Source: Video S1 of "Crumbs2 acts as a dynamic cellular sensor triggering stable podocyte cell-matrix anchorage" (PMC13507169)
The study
The authors express CRB2, the related CRB3A and mutants in AB8/13 cells, an immortalized human podocyte line that does not make CRB2 by itself, and test effects on membrane dynamics, cell forces, adhesion and migration.

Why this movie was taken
It is a live co-culture of two AB8/13 populations seeded in equal numbers on a glass-bottom dish. One expresses full-length CRB2 with GFP in its extracellular part; the other expresses only intracellular mCherry, with no membrane targeting. Both panels show the same field. Left: CRB2-GFP green, mCherry red. Right: CRB2-GFP in a Fire intensity scale (purple low, orange to white high), mCherry in grayscale. Green rectangles in the right panel were added by the authors to mark cell-cell contact regions. Confocal images, about 10 min apart; the printed clock runs from 00:00 to 15:40 h. Scale bar 20 µm.

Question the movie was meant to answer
How do CRB2-GFP cells behave, and where is the CRB2-GFP signal over time, when they meet each other or meet mCherry cells?

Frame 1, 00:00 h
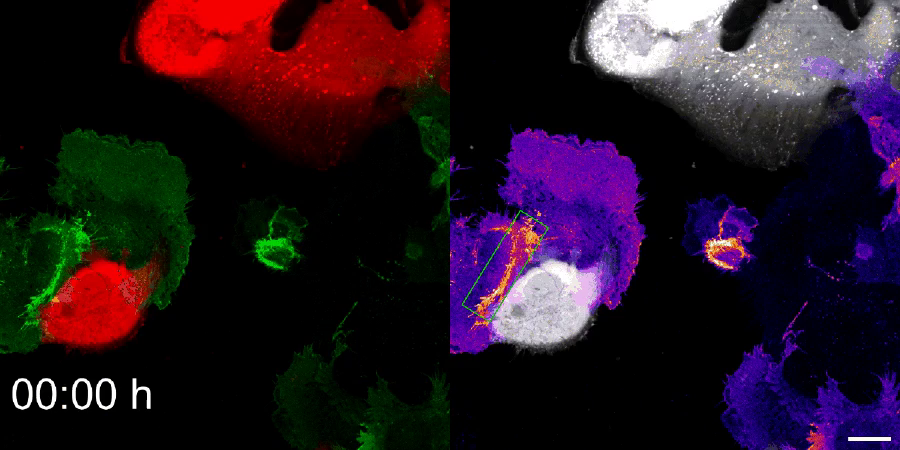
Podocytes are the kidney cells whose interlocking foot processes, joined by slit diaphragms, form part of the blood filter. CRB2, a transmembrane protein with a long extracellular domain and a short cytoplasmic tail that binds polarity and cytoskeletal adaptors, is needed for that architecture in vivo. AB8/13 cells make none of their own, so here CRB2-GFP reports only the introduced protein, while mCherry fills the interior of neighbours lacking it. The mixture tests whether CRB2 gathers where both partners carry it, which would suggest binding in trans, or at any contact, and how the membranes then behave.

At the start, CRB2 already covers the surface of spread cells at a low, fairly even level, reaching broad lamellae and fine marginal spikes. It is much denser along the boxed contact between two CRB2 cells, in a ragged, branching band. The larger cell curves around a compact mCherry cell, and CRB2 shows no comparable band along most of that border. Stacked or folded membrane could account for some of the boxed brightness. Contact with a CRB2-rich partner is also not the only route to high signal: a small CRB2 cell is intensely bright although it meets only the edge of a broad neighbour whose GFP signal is barely above background and which shows no mCherry. Its membrane may be folded or its expression high. One time point cannot show whether CRB2 was recruited.

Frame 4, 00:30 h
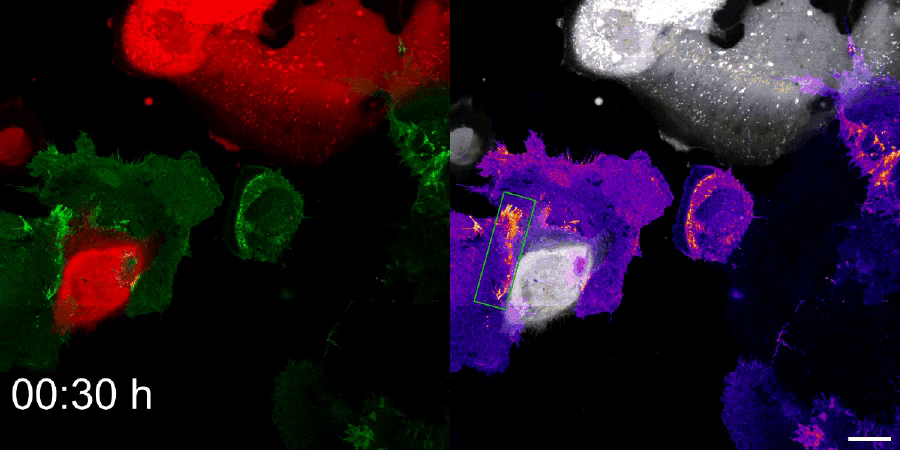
The contact between the two CRB2 cells holds for the half hour while their free margins remodel, so CRB2 enrichment here outlives a passing ruffle. It is not constant, though: the band swings with the shifting cells, becomes thinner and patchier, and its densest area falls by roughly half, staying brightest at one end, where short branches splay out. The junction therefore keeps its place while its CRB2 is rearranged and partly dispersed.

The larger cell's broad lamella narrows, then flattens back, leaving fine spikes, while a new lobe advances toward the small CRB2 cell; a gap still separates them. Actin-driven protrusion and contractile retraction probably power this turnover.

The small cell spreads to about 1.7 times its starting area, and its intense patch gives way to a dimmer surface with a bright arc behind a thin lamella. Its total CRB2 signal changes by only about a quarter while the densest area halves, which favours folded membrane over unusually high expression as the source of its early brightness.

Against the mCherry cell, CRB2 forms only a short, thin bright line, so some enrichment, or overlapping membrane, can occur there too.

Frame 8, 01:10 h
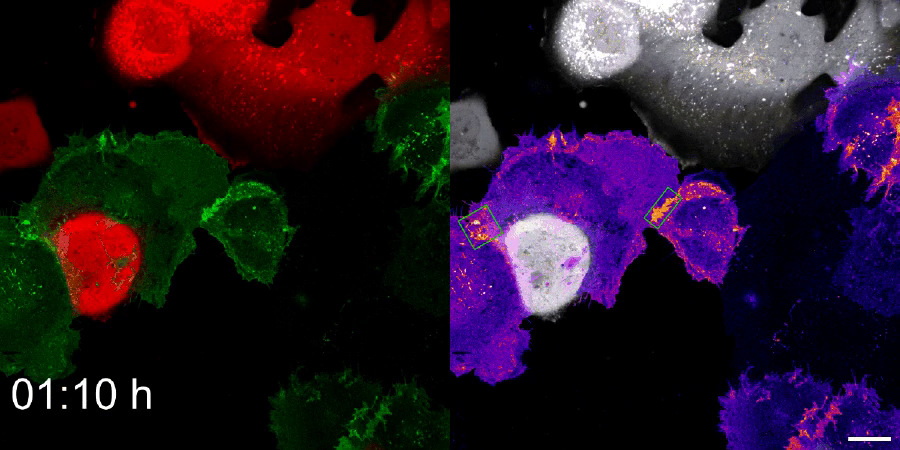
A second CRB2-CRB2 contact forms, and CRB2 becomes concentrated there within about 10 minutes of a clear touch at 01:00. Before that the small cell changes shape repeatedly: at 00:40 its thin lamella touches or nearly touches the larger cell's edge, without a dense patch, and by 00:50 it has withdrawn. The larger cell's lobe then advances. They meet at 01:00 along a thin bright line, which by 01:10 is a dense, jagged patch, while the lobe's bright free rim has largely faded. This fits trapping of mobile CRB2 by binding in trans, but overlapping or buckled membranes could contribute, and the small cell's bright arc and a tuft on the larger cell's free margin show that contact is not required.

Meanwhile the older contact shortens, and its CRB2 band breaks into branches and then a few spots, so enrichment there is running down, at least for now. Puncta in the left-hand cell might be internalized CRB2, though surface folds are possible.

Where the lobe nears the large mCherry cell, no comparable patch appears.

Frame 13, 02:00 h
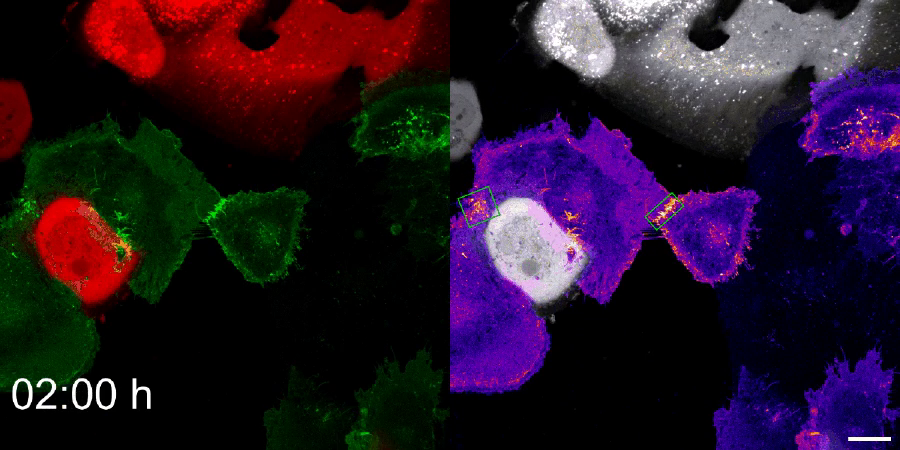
The second CRB2-CRB2 contact persists for the whole interval but keeps remodelling: its CRB2 patch broadens by 01:30, then condenses into a narrow band of bright streaks. By 02:00 fine CRB2-bearing threads span the gap beside it, probably membrane tethers left as part of the contact peels apart under tension. The streaks fit trans-bound CRB2, but stretched or overlapping membrane could also produce them.

At the older contact, the spots regrow into a branched patch, strongest near 01:40, then fade again. Enrichment there therefore fluctuates rather than running steadily down.

The left-hand cell spreads smoothly at 01:20, retracts to a spiky, bright margin with branched interior clusters by 01:40, then spreads again as most clusters vanish. This reversible coupling favours membrane folding over internalization as the source of its puncta.

From 01:30 the larger cell also builds branching CRB2 clusters beside the compact mCherry cell, bright by 02:00. A CRB2-bearing partner is thus not required for strong local enrichment; folding against or over that neighbour is plausible.

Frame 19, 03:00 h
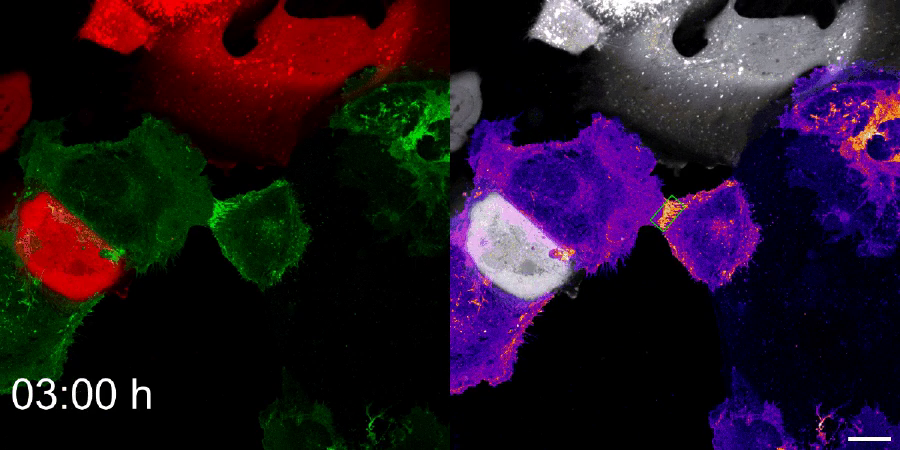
The second CRB2-CRB2 contact grows denser even as it narrows to a neck. The side threads are gone by 02:40, and the streaks widen into a comb of short CRB2 strands, mostly on the small cell's side. Binding in trans could hold it, but a patch this deep and one-sided suggests overlapping lamellae or membrane gathered under tension as well. At the older contact, the patch is down to a few spots from 02:10, so enrichment there has largely ended for now.

The left-hand cell extends a pointed lobe by 02:20, retracts by 02:30, re-extends at 02:40 and retracts again. Its spiky margin brightens with each retraction, but clusters also persist through re-extension, so folding may not explain all of them.

Beside the compact mCherry cell, the clusters shrink to one corner, where a small bright one remains. Meanwhile the upper-right CRB2 cell gathers a dense network around a dark, unlabelled area, more extensive than either contact patch. Dim CRB2 lamellae from neighbouring cells reach its border there, so this network may itself include CRB2-CRB2 contact and cannot serve as an example of enrichment without a partner.

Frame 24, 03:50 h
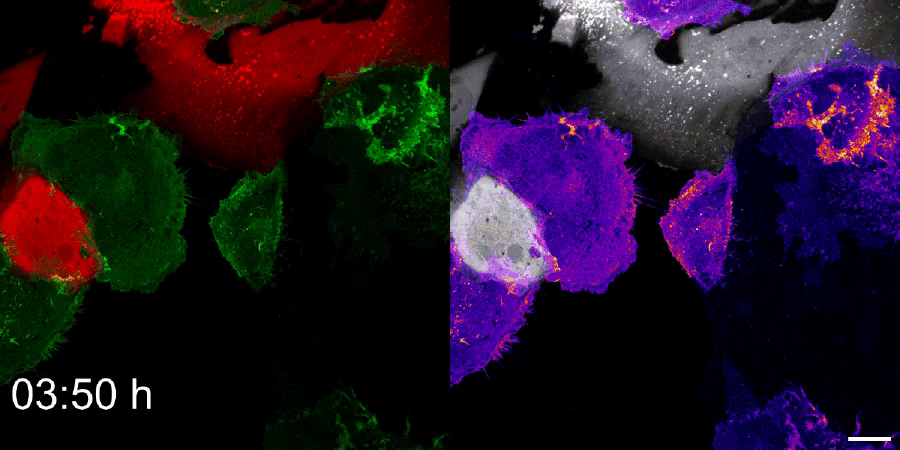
The second CRB2-CRB2 contact fails, so its density at 03:00 did not mean a stable junction. The patch loosens into separate strands by 03:10, and by 03:20 only fine CRB2-bearing threads bridge the gap. They lengthen and straighten as the cells part, and are faint by 03:50. They are probably membrane tethers pulled from residual adhesions; binding in trans could anchor them, but so could other adhesion molecules. The patch disperses as the contact opens, although CRB2 clusters remain near the small cell's facing margin. A small lobe of the larger cell brightens there at 03:30, then that margin spreads into a smooth, dimmer lamella.

The larger cell also builds branched clusters along its far margin, away from any visible CRB2 partner. The left-hand cell again spreads, retracts with a bright, spiky margin and interior clusters, then spreads, supporting folding. Where CRB2 lamellae cross the large mCherry cell, the signal stays low, so such overlap alone does not concentrate CRB2.

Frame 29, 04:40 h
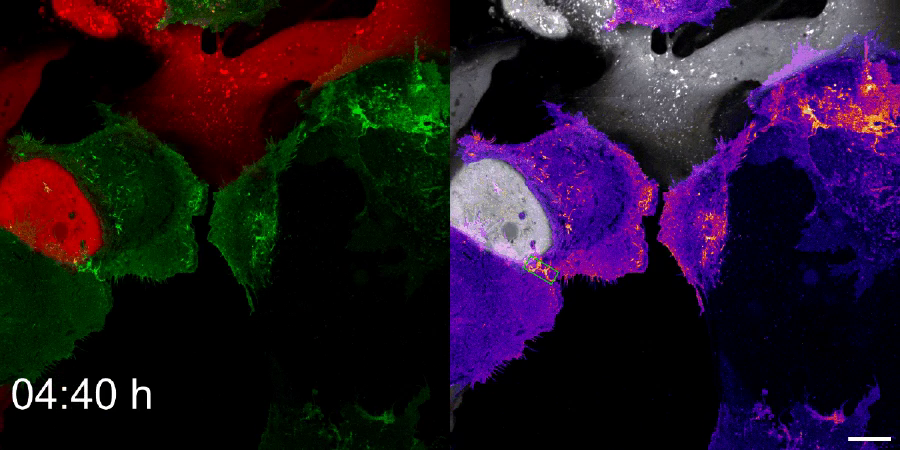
The older CRB2-CRB2 contact rebuilds, so its earlier loss was only temporary. CRB2 is a small spot there at 04:00 and still small at 04:20. It thickens by 04:30 and stretches into a short branched band by 04:40, as the left-hand cell spreads and the larger cell's new lobe widens the shared border. Growth of the band with the border fits local trapping by binding in trans, though overlapping or crumpled edges remain possible.

The threads at the broken contact are gone by 04:00. The larger cell then sends out a point that touches or nearly touches the small cell at 04:10, without a dense patch, and rounds back by 04:20. Its retracted margins become bright and spiky, and by 04:40 a patch faces the small cell across a visible gap, so proximity alone should not be read as a junction.

The small cell extends toward the upper-right CRB2 cell and appears to meet it by 04:40, with only scattered CRB2 spots. That neighbour's lamella overlaps the mCherry cell with low, even signal, again showing overlap is insufficient.

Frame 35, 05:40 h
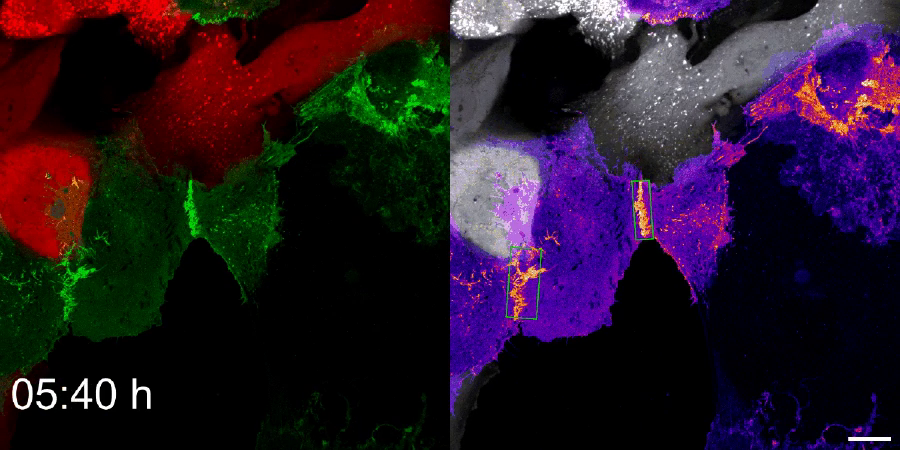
Both CRB2-CRB2 contacts now strengthen together, showing that the second one can rebuild after complete separation. The larger and small cells join along a thin bright line at 04:50, within about 10 minutes of a visible gap. CRB2 thickens there into a dense, nearly straight band that lengthens through 05:40. The older contact's band also lengthens several-fold, becoming thick by 05:20 and branched afterward.

The larger cell loses its bright, spiky edge and flattens while both bands grow, so retraction folding explains them poorly. Trapping by binding in trans fits better, though locally interdigitated membrane remains possible. Branched clusters also form within its surface, peak at 05:10–05:20 and mostly vanish by 05:30, while the contact bands persist. Because they coexist with spreading, they need not reflect whole-cell retraction.

CRB2 lamellae overlapping the compact mCherry cell stay mostly dim. The small cell's link to the upper-right CRB2 cell thins to threads as that neighbour draws back, its dense network opening into a ring.

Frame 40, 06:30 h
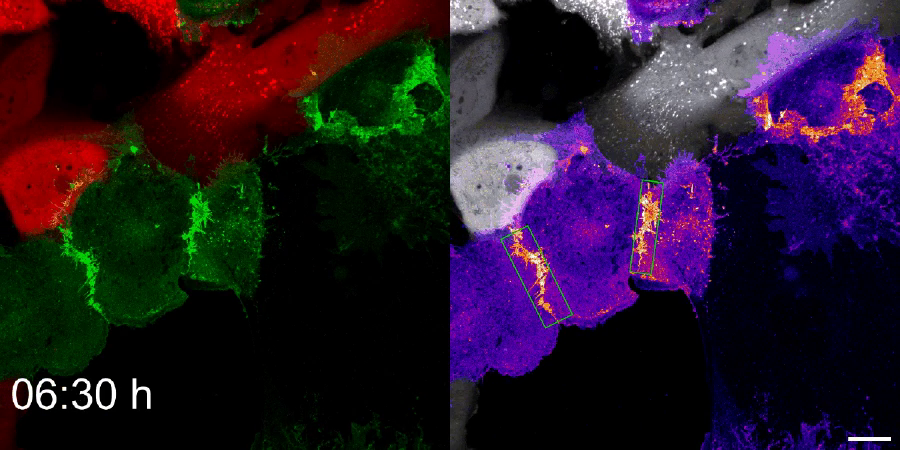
Both CRB2-CRB2 contacts now survive a full retraction and respreading of the larger cell, so they hold better than when the second one peeled apart at 03:20. Its free margin pulls back by 05:50, leaving fine retraction fibres, then ruffling lobes re-advance by 06:10–06:20 and flatten by 06:30.

At the older contact, CRB2 broadens into a compact patch as the border shortens, then draws out into a longer, narrower branched band as both cells spread. This suggests a retained pool being gathered and stretched, either trans-bound CRB2 or folded membrane. At the second contact, CRB2 stays dense and the band lengthens as lamellae fill in its lower end.

Elsewhere enrichment is briefer: clusters form along the larger cell's upper margin and over the compact mCherry cell, peaking around 06:00–06:10, and largely fade with respreading. Overlap there was therefore not consistently dim. Persistence, more than brightness, now distinguishes the CRB2-CRB2 contacts. The threads to the upper-right cell break into spots.

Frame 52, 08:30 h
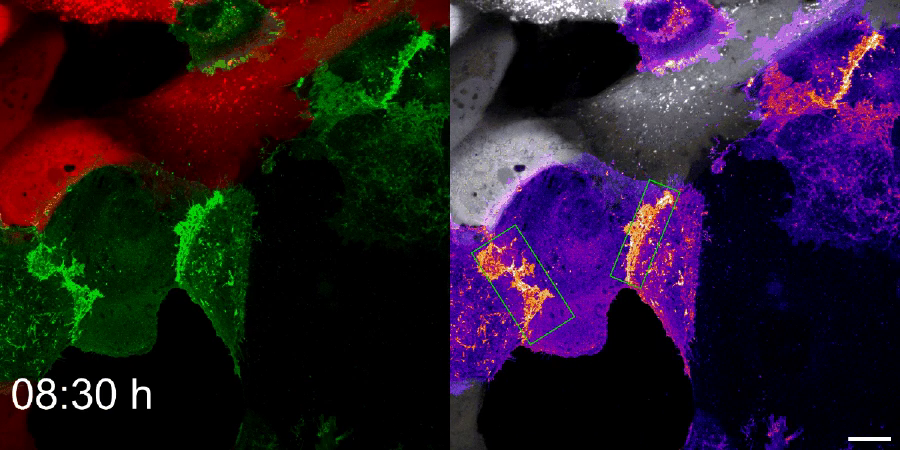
Both CRB2-CRB2 contacts now last another two hours of pulling, while enrichment against the compact mCherry cell again comes and goes. Clusters form there and in the larger cell's upper surface around 07:10, as its lower margin retracts and turns spiky, then mostly vanish as it respreads.

The older contact swings with these movements. At 07:30 a new stretch of border carries only a thin CRB2 line below the dense band; by 07:50 a thick, branched patch reaches the free margin. Trapping in trans could thicken it, but renewed retraction may also have gathered membrane there. By 08:30 the patch is a zigzag and the left-hand cell carries many short clusters.

The second band widens, then condenses into a straighter strip, as the small cell stretches into a tail, probably under tension. Along its other flank the small cell borders a broad, very dim neighbour in a nearly straight edge, where CRB2 forms no comparable dense band.

The upper-right ring closes into a band with CRB2 signal on both sides, which supports reading that network as a CRB2-CRB2 contact.

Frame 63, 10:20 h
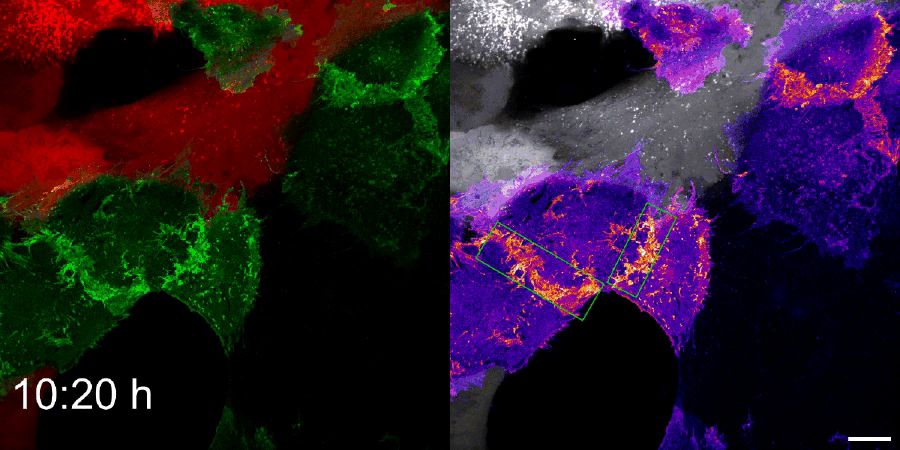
The older CRB2-CRB2 contact now moves as a unit between two cells trading territory. The left-hand cell spreads beneath the larger cell's lower side while that cell's free lobe retracts, spiky by 09:20. Their shared band pivots and lengthens, and by 10:00 it reaches the second band where the three cells meet. CRB2 stays enriched along most of this shifting border, as expected if binding in trans keeps capturing mobile protein. The band is several micrometres wide, however, suggesting overlapping or interdigitated lamellae rather than a simple edge-to-edge junction.

The left-hand cell's short interior clusters mostly vanish by 09:10 as it spreads, again favouring folds. By 10:20 its band is patchier and the larger cell has regained surface clusters, so remodelling continues. The second band frays into a comb but holds.

Fresh CRB2 lobes and spikes over the mCherry neighbours remain comparatively dim. The upper-right band broadens into an arc along its dimmer CRB2 neighbour, strengthening the case for a CRB2-CRB2 contact there.

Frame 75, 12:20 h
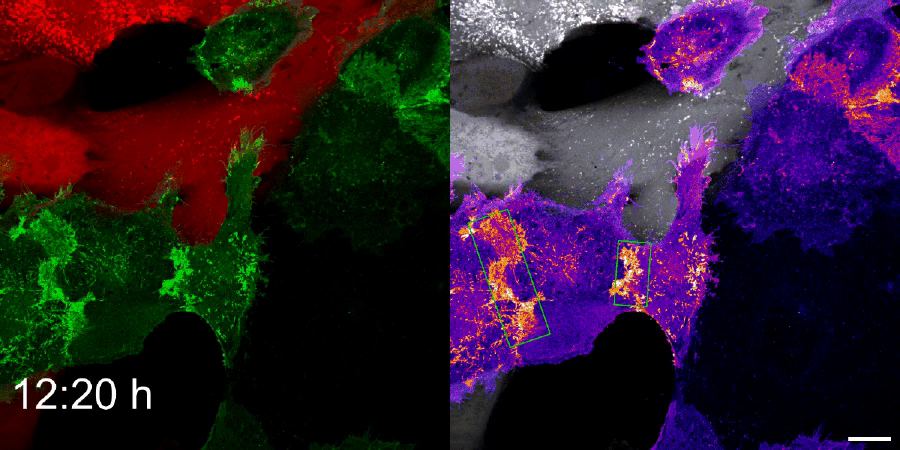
The older CRB2-CRB2 contact survives a reversible tug-of-war. The larger cell's lower lobe advances from 10:30 and within about 10 minutes swings the band upright, parting it from the second contact. The left-hand cell then regains that ground by 11:20–11:40, and by 12:20 the larger cell has pushed back again. CRB2 stays dense throughout. Its upper part sometimes broadens into an even, feathered sheet, and a similar fan forms where the upper-right CRB2 cells meet. Overlapping lamellae would explain that shape, and binding in trans across the overlap could then concentrate CRB2 beyond simple stacking.

The second contact remains very bright but is much shorter by 12:20. A rounded mCherry lobe now sits between the larger cell and the small cell, which has sent a long, spiky arm across the mCherry cell. CRB2 stays lower along most of that arm, apart from passing streaks, and forms no lasting band there, consistent with partner-dependent retention.

Contact still does not explain all enrichment: the top CRB2 cell, with no visible CRB2 partner, gains interior clusters and a bright edge patch as it reshapes, probably through membrane folding.

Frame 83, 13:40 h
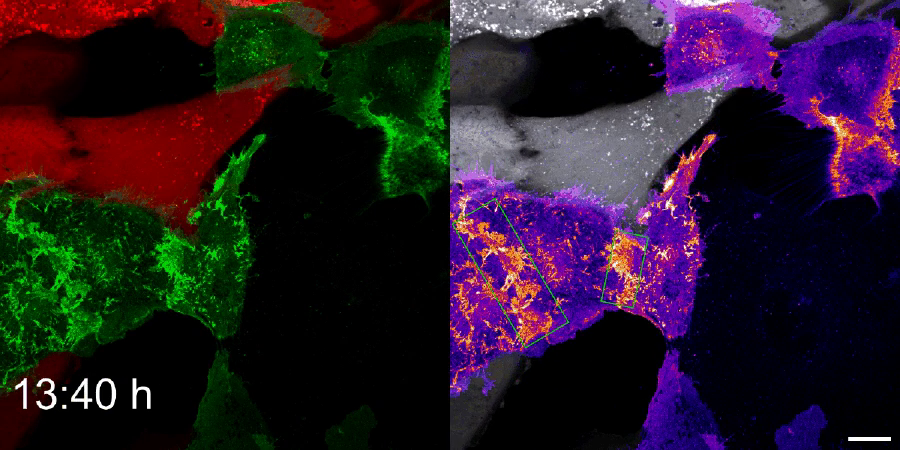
The upper-right CRB2-CRB2 contact outlasts the collapse of one partner, suggesting that it resists tension. The broad, dim cell stays spread until about 13:10, draws in by 13:30, then shrinks to a small remnant by 13:40, leaving fine CRB2-bearing retraction fibres. Loss of substrate adhesion under actomyosin tension is the likely cause. The contact's fan had already narrowed to a dense band by 13:10–13:20, so enrichment preceded the collapse; binding in trans could hold it, but other adhesions may too. Its dim membrane also brightens, notably along the free edge, as expected when membrane crowds into less area.

Not every CRB2-CRB2 touch gains a band. By 13:40 the top CRB2 cell and the upper-right CRB2 cell meet through two narrow bridges that carry only a small CRB2 spot.

The small cell's arm narrows and develops bright clusters as the mCherry cell's border withdraws, mainly off that neighbour.

At the older contact, the left-hand cell's lobe swings the band nearly sideways by 13:10, then retracts. By 13:40 the band is patchy amid many surface clusters, making junctional CRB2 harder to separate from folds. The second contact persists and broadens into a feathered patch.

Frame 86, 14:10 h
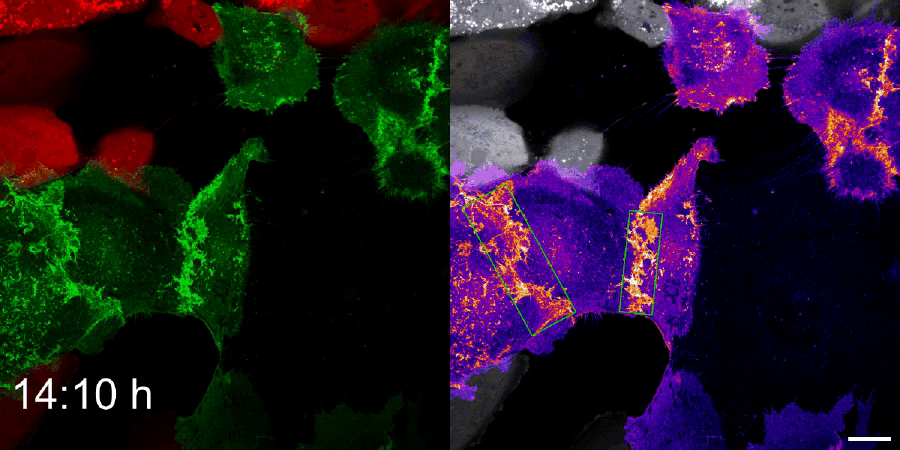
Spreading of the larger CRB2 cell now separates junctional CRB2 from surface folds, which were hard to tell apart at 13:40. Its scattered clusters thin by 13:50 and are mostly gone by 14:00, as it flattens and pushes a smooth, dim lobe into vacated ground, yet both contact bands stay dense. Folds should smooth out with spreading; CRB2 bound in trans, or interdigitated membrane at the junction, would remain.

The space opens because the large mCherry cell abruptly pulls in, rounding up by 14:00, probably through adhesion loss under contractile tension. Once its lobe leaves the cleft, the second CRB2-CRB2 contact lengthens by 13:50 into a tall band, as if zipping up where the neighbour had kept the membranes apart. Where the larger cell's lobe overlaps the rounded mCherry cell, CRB2 stays low.

The small cell's arm remains bright along a free edge above the junction, so enrichment still has a contact-independent component. The collapsed upper-right cell's remnant keeps its dense contact, which broadens around it. The narrow bridge between the top and upper-right CRB2 cells, by contrast, never gains a band and parts by 14:00, leaving fine threads. Short-lived CRB2-CRB2 contact can therefore fail without visible recruitment.

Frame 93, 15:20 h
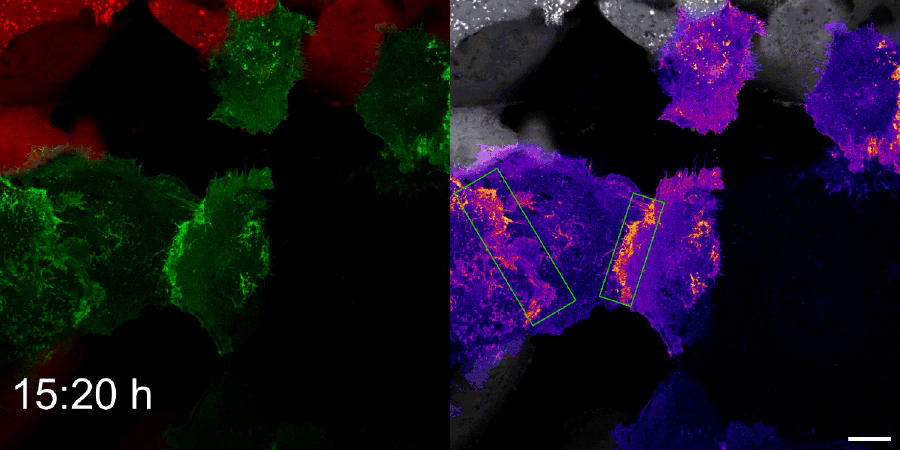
The second CRB2-CRB2 contact consolidates into a straighter border while the older one is reshaped, and CRB2 signal dims along both. The larger cell's smooth lobe moves up beside the small cell's arm, which shortens and broadens by 14:30. The jagged second band extends upward by 14:40, then compacts into a tilted, narrower ribbon as the small cell spreads. Trans-bound CRB2 gathered along a straightening border would fit, but so would unfolding of buckled membrane. Clusters near the small cell's far margin persist where it borders only the very dim neighbour.

At the older contact, the band splits, regathers by 15:00, and is in dimmer fragments by 15:20, as a low-signal lamella spreads across it. Cell surfaces and the very dim neighbour lose signal too, and each band stays about three times brighter than its own cells, so a focus change or bleaching probably accounts for much of the dimming; a selective loss of CRB2 from the older contact is not shown.

The large mCherry cell does not respread but shrinks further, drawn up against the compact mCherry cell. The upper-right contact stays dense until about 15:00, then frays by 15:20 as the remnant flattens into a dim lamella.

